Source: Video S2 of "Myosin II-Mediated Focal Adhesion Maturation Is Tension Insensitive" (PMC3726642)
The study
The authors lower myosin II activity in U2OS human osteosarcoma cells with different doses of the Rho-kinase (ROCK) inhibitor Y-27632. They then measure focal adhesions, actin and the force the cells exert on their substrate.

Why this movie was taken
It shows a live cell in 2 µM Y-27632, the lowest dose in the movie series (others show an untreated cell and 5 and 10 µM). Cells were incubated in the drug for 1 hour before the experiment. The cell sits on a soft fibronectin-coated polyacrylamide gel (2.8 kPa) containing fluorescent beads. Three panels show the same field: left, actin (GFP-actin, grey); middle, paxillin, a focal adhesion protein (mApple-paxillin, grey); right, a heatmap of traction stress magnitude calculated from bead displacements, blue low to dark red high, colour bar in Pa. Spinning-disk confocal. The printed clock is min:sec, 00:00 to 25:00; 51 frames, so about 30 s apart. Scale bar 20 µm.

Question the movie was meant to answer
How do focal adhesions, actin and traction stress behave over time in a cell with partly inhibited ROCK?

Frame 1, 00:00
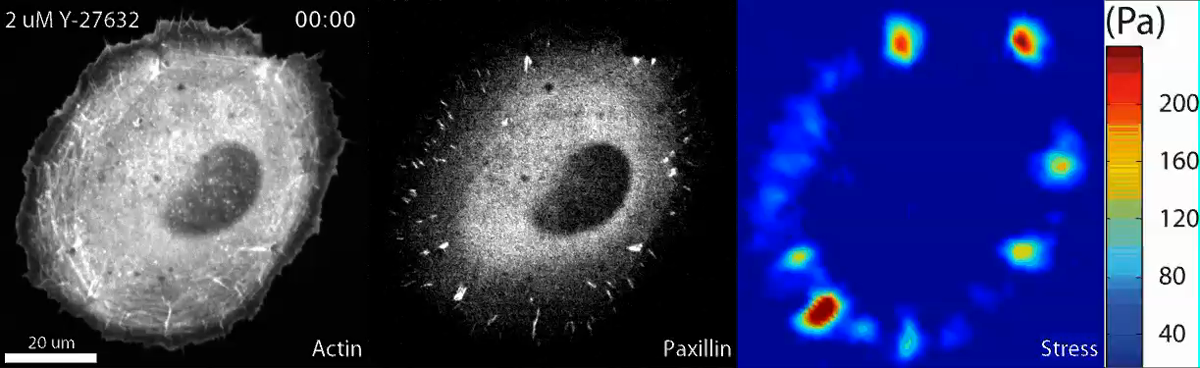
A U2OS cell pulls on its substrate through a mechanical chain: myosin II contracts actin bundles, the bundles end at focal adhesions containing paxillin, and integrins there grip the fibronectin on the gel. ROCK keeps myosin II active by phosphorylating its regulatory light chain and inhibiting the phosphatase that reverses this. Y-27632 at 2 µM should therefore weaken contraction without abolishing it, and the movie tests how adhesions, actin and force behave under that reduced drive.

After an hour in the drug, this cell is well spread and still contractile. A thin, actin-poor rim, probably lamellipodium, surrounds most of it, and just behind it actin forms bundles running parallel to the edge, like transverse arcs. No thick stress fibres cross the cell centre, which fits partial ROCK inhibition, though one cell without its untreated control cannot prove that. Paxillin marks many short, mostly radial adhesions confined to the periphery, while its diffuse signal is the cytoplasmic pool, excluded from the nucleus. Traction is just as peripheral, and uneven: a few sites, near the larger adhesions and bright actin foci, reach about 200 Pa or more, whereas many small adhesions bear little resolvable stress. Force on the gel thus seems concentrated at a few anchor points around a nearly symmetric, unpolarised cell.

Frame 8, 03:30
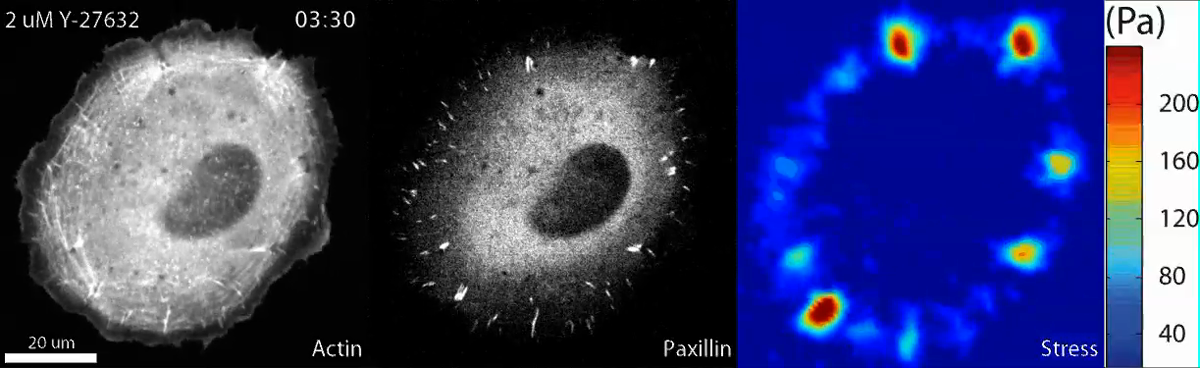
The cell keeps the same anchor points but pulls harder on several of them, so partial ROCK inhibition has not left it at a fixed tension. Both upper anchors strengthen: the upper-left one rises from about 200 Pa toward the top of the scale within two minutes, and the strongly stressed patch under the upper-right one enlarges. The lower-right site climbs from about 145 to 175 Pa. The strongest lower-left anchor holds, while the small site beside it weakens from about 140 to 100 Pa. Paxillin spreads slightly at the upper-left anchor but does not grow at the lower-right one, so a stronger pull can come with adhesion growth but does not need it on this time scale.

Actin is livelier. Arcs behind the left edge drift toward the cell centre at a few tenths of a micrometre per minute, the centripetal flow known for transverse arcs in U2OS cells (PMC4714978). The thin rim draws in by about 1 µm along the upper right and bulges by 2-3 µm at the lower right. This fits lamellipodial assembly, probably Arp2/3-driven, continuing ahead of a contractile arc network held by stable anchors.

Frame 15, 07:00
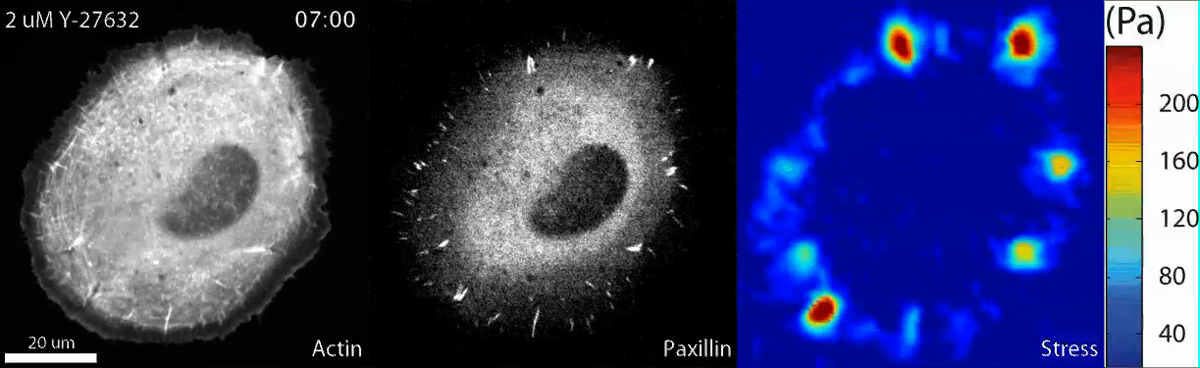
The cell shifts load among its main anchors while total force changes little. The strongly stressed patches under both upper anchors expand to nearly twice their earlier area, while the patch under the strongest lower-left anchor shrinks. All three still saturate the scale, so only their spread reports this. Paxillin follows: the upper-left adhesion thickens and the fan-shaped lower-left one thins, as expected if tension helps adhesions grow or keep their size. The lower-right site eases from roughly 170 to 150 Pa without clear loss of paxillin, so smaller swings probably reflect varying pull.

The left side starts to give way. Small adhesions there drop from roughly 19 to 13, and the thicker cell body behind the upper-left edge draws back by 1-2 µm as its arcs flow inward and look finer. The rim it leaves becomes finely spiky. Along the upper right the rim also keeps drawing in, by another 1-2 µm, so the outline turns smoother and rounder. Loss of small adhesions may let the arcs pull the body inward, or the retreat may remove their support; the frames do not settle the order.

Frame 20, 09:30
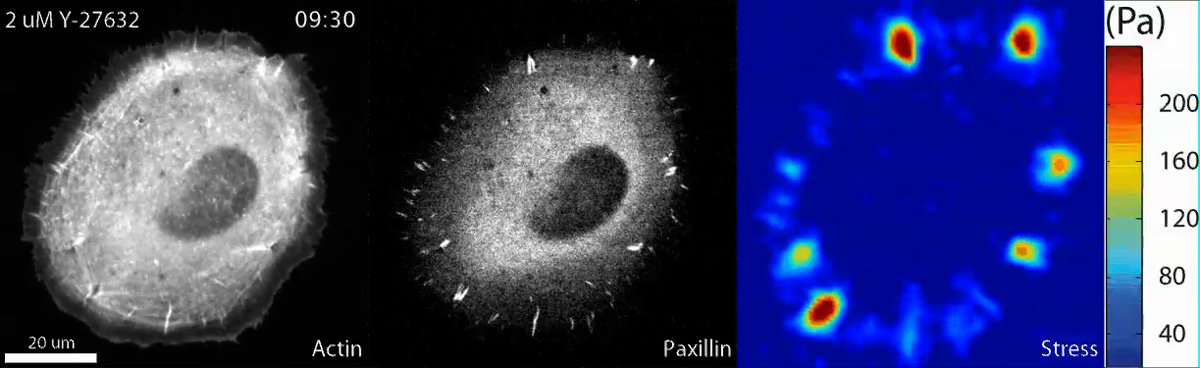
The cell loads a smaller anchor on its lower-left side without visibly enlarging that adhesion. Traction at the site beside the strongest lower-left anchor climbs from roughly 105 to 140 Pa, reversing its early weakening, while its paxillin cluster keeps its place and size. The strongest lower-left anchor dips around 08:00, just as its neighbour rises, then partly recovers. Load may therefore be shared between the two, though the recovery means this is not a simple transfer. The upper-left anchor keeps its wide patch of high stress, while the upper-right one eases.

Along the left margin, weak stress falls by more than half and breaks into small patches. The arcs there keep flowing inward at about half a micrometre per minute, and the upper-left cell body withdraws by a further 1-1.5 µm behind a ragged fringe. The small adhesions at this margin are thinning out too, so the arcs probably have fewer places to pass their pull to the gel. Straighter bundles near the lower-left anchors become more distinct and could carry more of the load, but bead displacement cannot show which bundle does so. The rim bulges slightly at the lower right.

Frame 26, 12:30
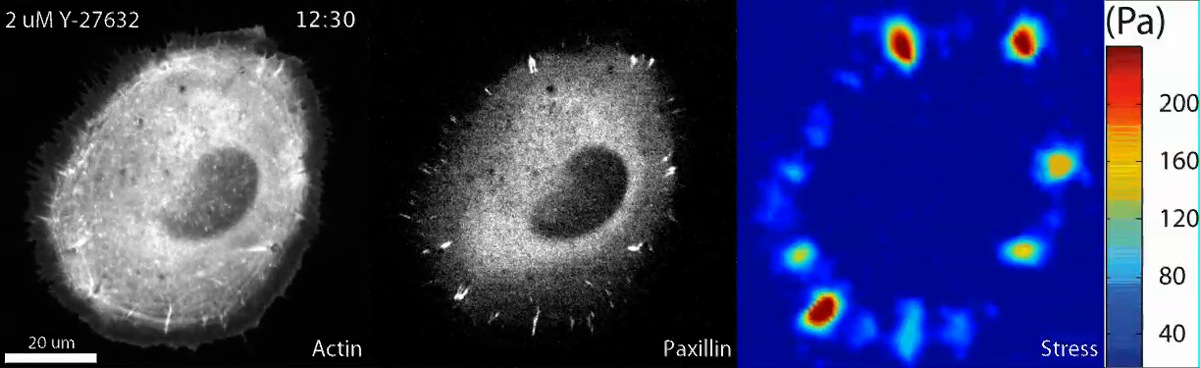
The cell keeps its main anchors under load while its left side continues to let go. The small left-margin adhesions lose about a third of their remaining paxillin area, and the cell body there retreats by another 1-1.5 µm. Arcs carried along with it sharpen at the left and lower-left edge, perhaps because they are packed together as they flow inward; in other U2OS cells, arcs fuse during this flow (PMC4714978). The adhesions that survive are mostly the larger ones.

The three strongest traction sites stay at the top of the scale. The weaker ones waver: the right-hand site peaks near 10:30 at about 190 Pa and then eases, and the lower-right site dips at 10:00, recovers and eases again. The small lower-left site falls to about 120 Pa by 10:30 and partly recovers, so its earlier rise was probably fluctuation rather than a lasting load shift. Their paxillin clusters stay put, as expected if motor pull or bundle coupling varies on stable adhesions. At the top right the rim pushes out by about 2 µm without a new strong traction site, consistent with assembly-driven protrusion that transmits little force.

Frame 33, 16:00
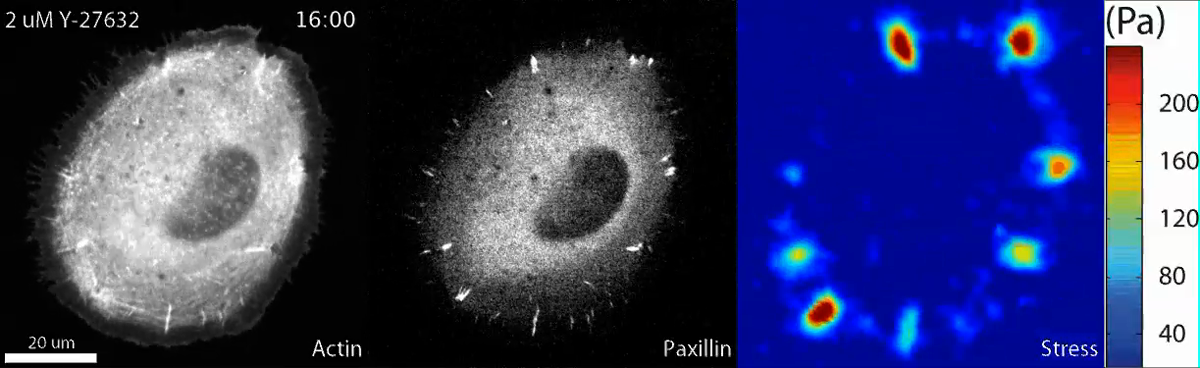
The cell still pulls mainly through the same anchors, but its upper-left margin has almost stopped pulling. Weak stress there largely disappears by 14:00, few small adhesions remain on that side, and the arcs behind the left and lower-left edges become less distinct. The cell body keeps drawing inward. With fewer adhesions to hold the arcs, their pull probably no longer reaches the gel there, though these stresses are close to the noise.

The lower-right site swings between roughly 150 and 190 Pa, highest at 14:00 and 15:00 and back near 150 Pa by 15:30. Its paxillin cluster and the short actin bundle beside it persist, so the adhesion stayed engaged. Varying motor pull or coupling to actin could explain the swings, but jumps between single frames are not far above the scatter of the traction map. The three strongest sites stay saturated.

The actin-poor rim looks broader along the right side because the thicker cell body behind it retreats by 0.5-1 µm while the outer edge stays put. This is withdrawal of the contractile body, not protrusion. Only at the top right does the rim push out a brief spike around 13:30, with no new lasting anchor.

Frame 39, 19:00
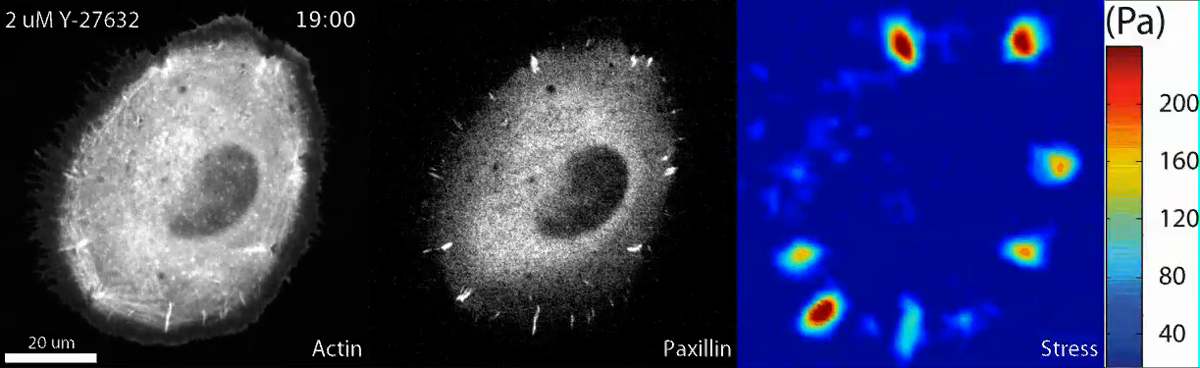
The cell raises the load on one anchor for about two minutes without a matching change in the adhesion. Traction at the smaller lower-left site stays near 130 Pa until 16:30, reaches about 190 Pa by 17:30, then eases to roughly 165 Pa by 19:00, while its paxillin cluster changes little and its short actin bundle persists. Because the rise lasts several frames, it is more likely a real change in motor pull or bundle coupling than noise. The strongly loaded upper-right anchor eases over the same interval: it stays saturated, but the stressed area around it shrinks. Other strong anchors hold.

The left cell body withdraws by another 1.5 µm behind its fringe, and only about five small adhesions remain there. Actin arcs along that edge and bundles near the lower-left anchors sharpen by 19:00, when the smaller site is already losing load, so visible bundling does not track force there. A focus shift may contribute, since faint scattered stress, probably noise, appears in the same frame. At the top right the rim extends by about 2 µm without a new strong traction site.

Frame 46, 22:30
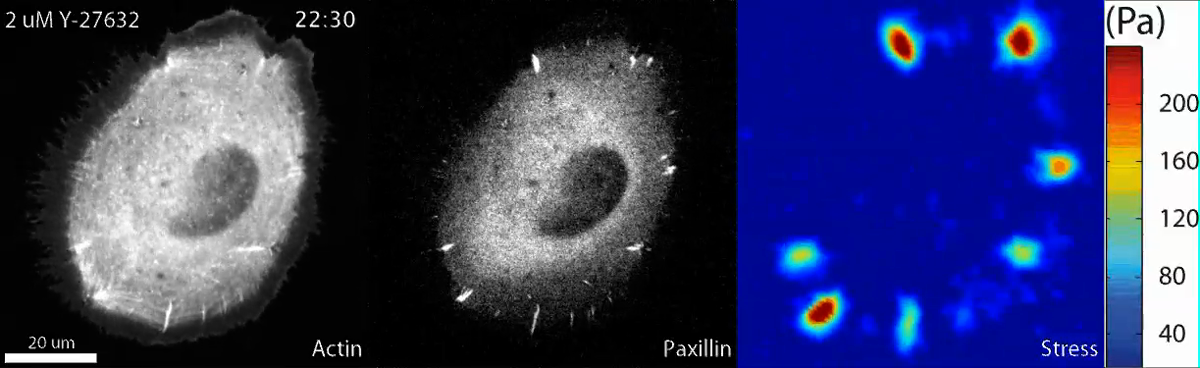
The cell moves load between anchors while total force on the gel stays nearly constant. The lower-right site peaks near 190 Pa at 19:30, drops to about 130 Pa by 21:00 and stays there, and the smaller lower-left site declines from roughly 165 to 135 Pa. Meanwhile the long adhesion at the bottom edge strengthens from about 90 to 120 Pa by 21:00 and holds that load, and the stressed area around the saturated upper-right anchor expands. This is redistribution, not a general loss of contraction. The weakening lower-right paxillin cluster keeps its shape and place, so its fall in load needs no visible disassembly.

On the left, the cell body draws in by a further 1-1.5 µm, few small adhesions remain, and the last weak stress fades by 22:30. The body edge now runs nearly straight between the strongest lower-left anchor and the bottom adhesion, which sits at its corner. An edge stretched between fewer anchors would put more load on such corners, a plausible but untested reason for the bottom site's rise. At the top right the rim pushes out around a notch, reaching its farthest extent around 20:00-21:00, without forming a new strong traction site.

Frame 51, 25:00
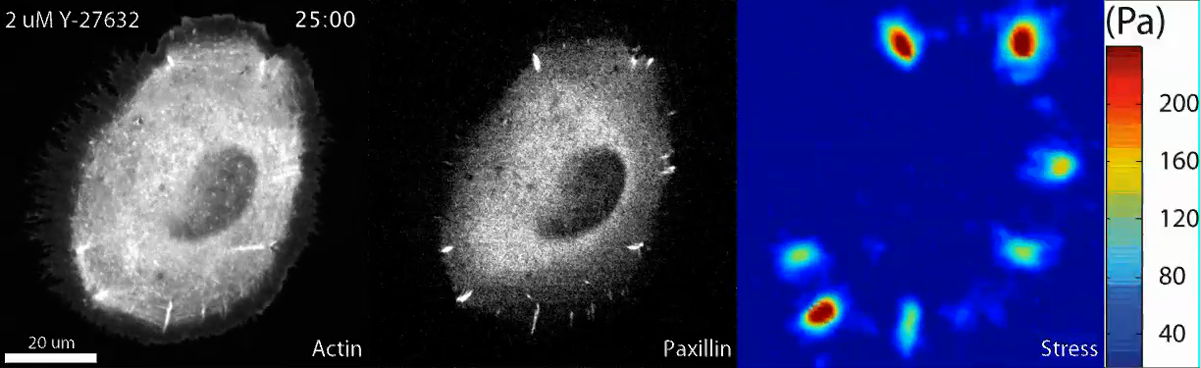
The cell ends the movie still contractile, held by the anchors it started with, while its left side retreats further. The left cell body draws in by almost 2 µm in this interval, leaving a wide spiky fringe and only one or two small adhesions on that margin. Force now comes almost entirely from a few anchors: the upper-right one carries its widest patch of high stress yet, the bottom adhesion keeps its newer load near 120 Pa, and the other two saturated sites hold. The lower-right site rises briefly near 23:00 and ends around 130 Pa, and the right-hand site flickers, then eases.

The short bundle at the lower-right adhesion becomes more distinct and slightly longer, and fine radial bundles sharpen near the right-hand adhesions, yet neither site ends with more load. Visible actin is therefore a poor readout of tension here: added filaments may carry little active myosin II, or the load may be shared differently.

The rim at the top flattens into a broad cap, advancing by about 2 µm at the top and easing back at the top right, with its notch still present beside the upper-right anchor. Residual myosin II probably sustains tension on stable adhesions, but this cell alone cannot show how much force ROCK inhibition removed.

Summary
In this cell, residual myosin II probably tensions peripheral actin bundles, and paxillin-containing adhesions pass that tension to the gel. At 00:00 a rounded cell has many small adhesions around its margin, with most force at a few larger ones. Those anchors persist to 25:00, but the load on them changes. Total traction rises by roughly 15-20% until about 07:00, then returns near its starting level. Early on, both upper anchors gain load while the strongest lower-left one loses some. After 19:00 the lower-right site falls from about 190 to 130 Pa, while the bottom adhesion rises from about 90 to 120 Pa and the upper-right anchor's stressed area widens.

Meanwhile arcs flow inward at a few tenths of a micrometre per minute, and from about 04:00-05:00 the left cell body withdraws steadily, by 7-8 µm in all, behind a spiky fringe. Small adhesions disappear on the left (about 20 to 2) and also become scarce on the right, while those along the bottom mostly persist. The cell's spread area falls by about 11%. Only the top and top-right rim clearly protrudes again after retracting.

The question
The movie answers it partly. With ROCK partly inhibited, this cell retains large, loaded adhesions for 25 minutes, but not a steady state: small adhesions and weak stress at the left margin are progressively lost and load is redistributed. Fast swings in force occur without matching paxillin changes. Slow trends sometimes match: paxillin grew with load at the upper-left anchor and thinned with it at the strongest lower-left one during the first 8-9 minutes. Visible actin bundles do not reliably predict force. Saturation hides peak stress at three sites, although the area of high stress still reports some of their changes.

In the companion movies, the untreated cell also reaches the top of the stress scale but keeps a roughly constant number of adhesions, while the 5 and 10 µM cells show only about a tenth of this cell's summed traction or less. With one cell per dose, this fits a dose-dependent loss of force but does not prove it, nor show what 2 µM changed in this cell.

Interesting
1. Small, weakly loaded adhesions disappear while large loaded ones survive. Load may stabilise adhesions, or retraction may remove small ones. I am sure of the loss, unsure of the cause. In other U2OS cells, 10 µM Y-27632 shrinks adhesions yet lengthens their lifetime (PMC12386929), so loss is not a simple expected effect of the drug. Test: track adhesions by age, size and traction before and after adding drug, and release tension locally by laser-cutting bundles.

2. The left cell body withdraws between persistent anchors while the top and top-right rim advances. This could be early polarisation, with retraction fibres on the left, or a chance shape change. Confidence is low for polarity. Test: image for hours with a membrane marker and a Rac or RhoA biosensor.

3. Load moves between anchors while total force changes little late in the movie. As the edge straightens between fewer adhesions, corner anchors such as the bottom one may take up the load; local myosin changes could do the same. I am moderately confident of the redistribution, less so of the cause. Test: image myosin light chain, vinculin tension and unsaturated traction together, and cut the edge bundle beside a corner anchor.

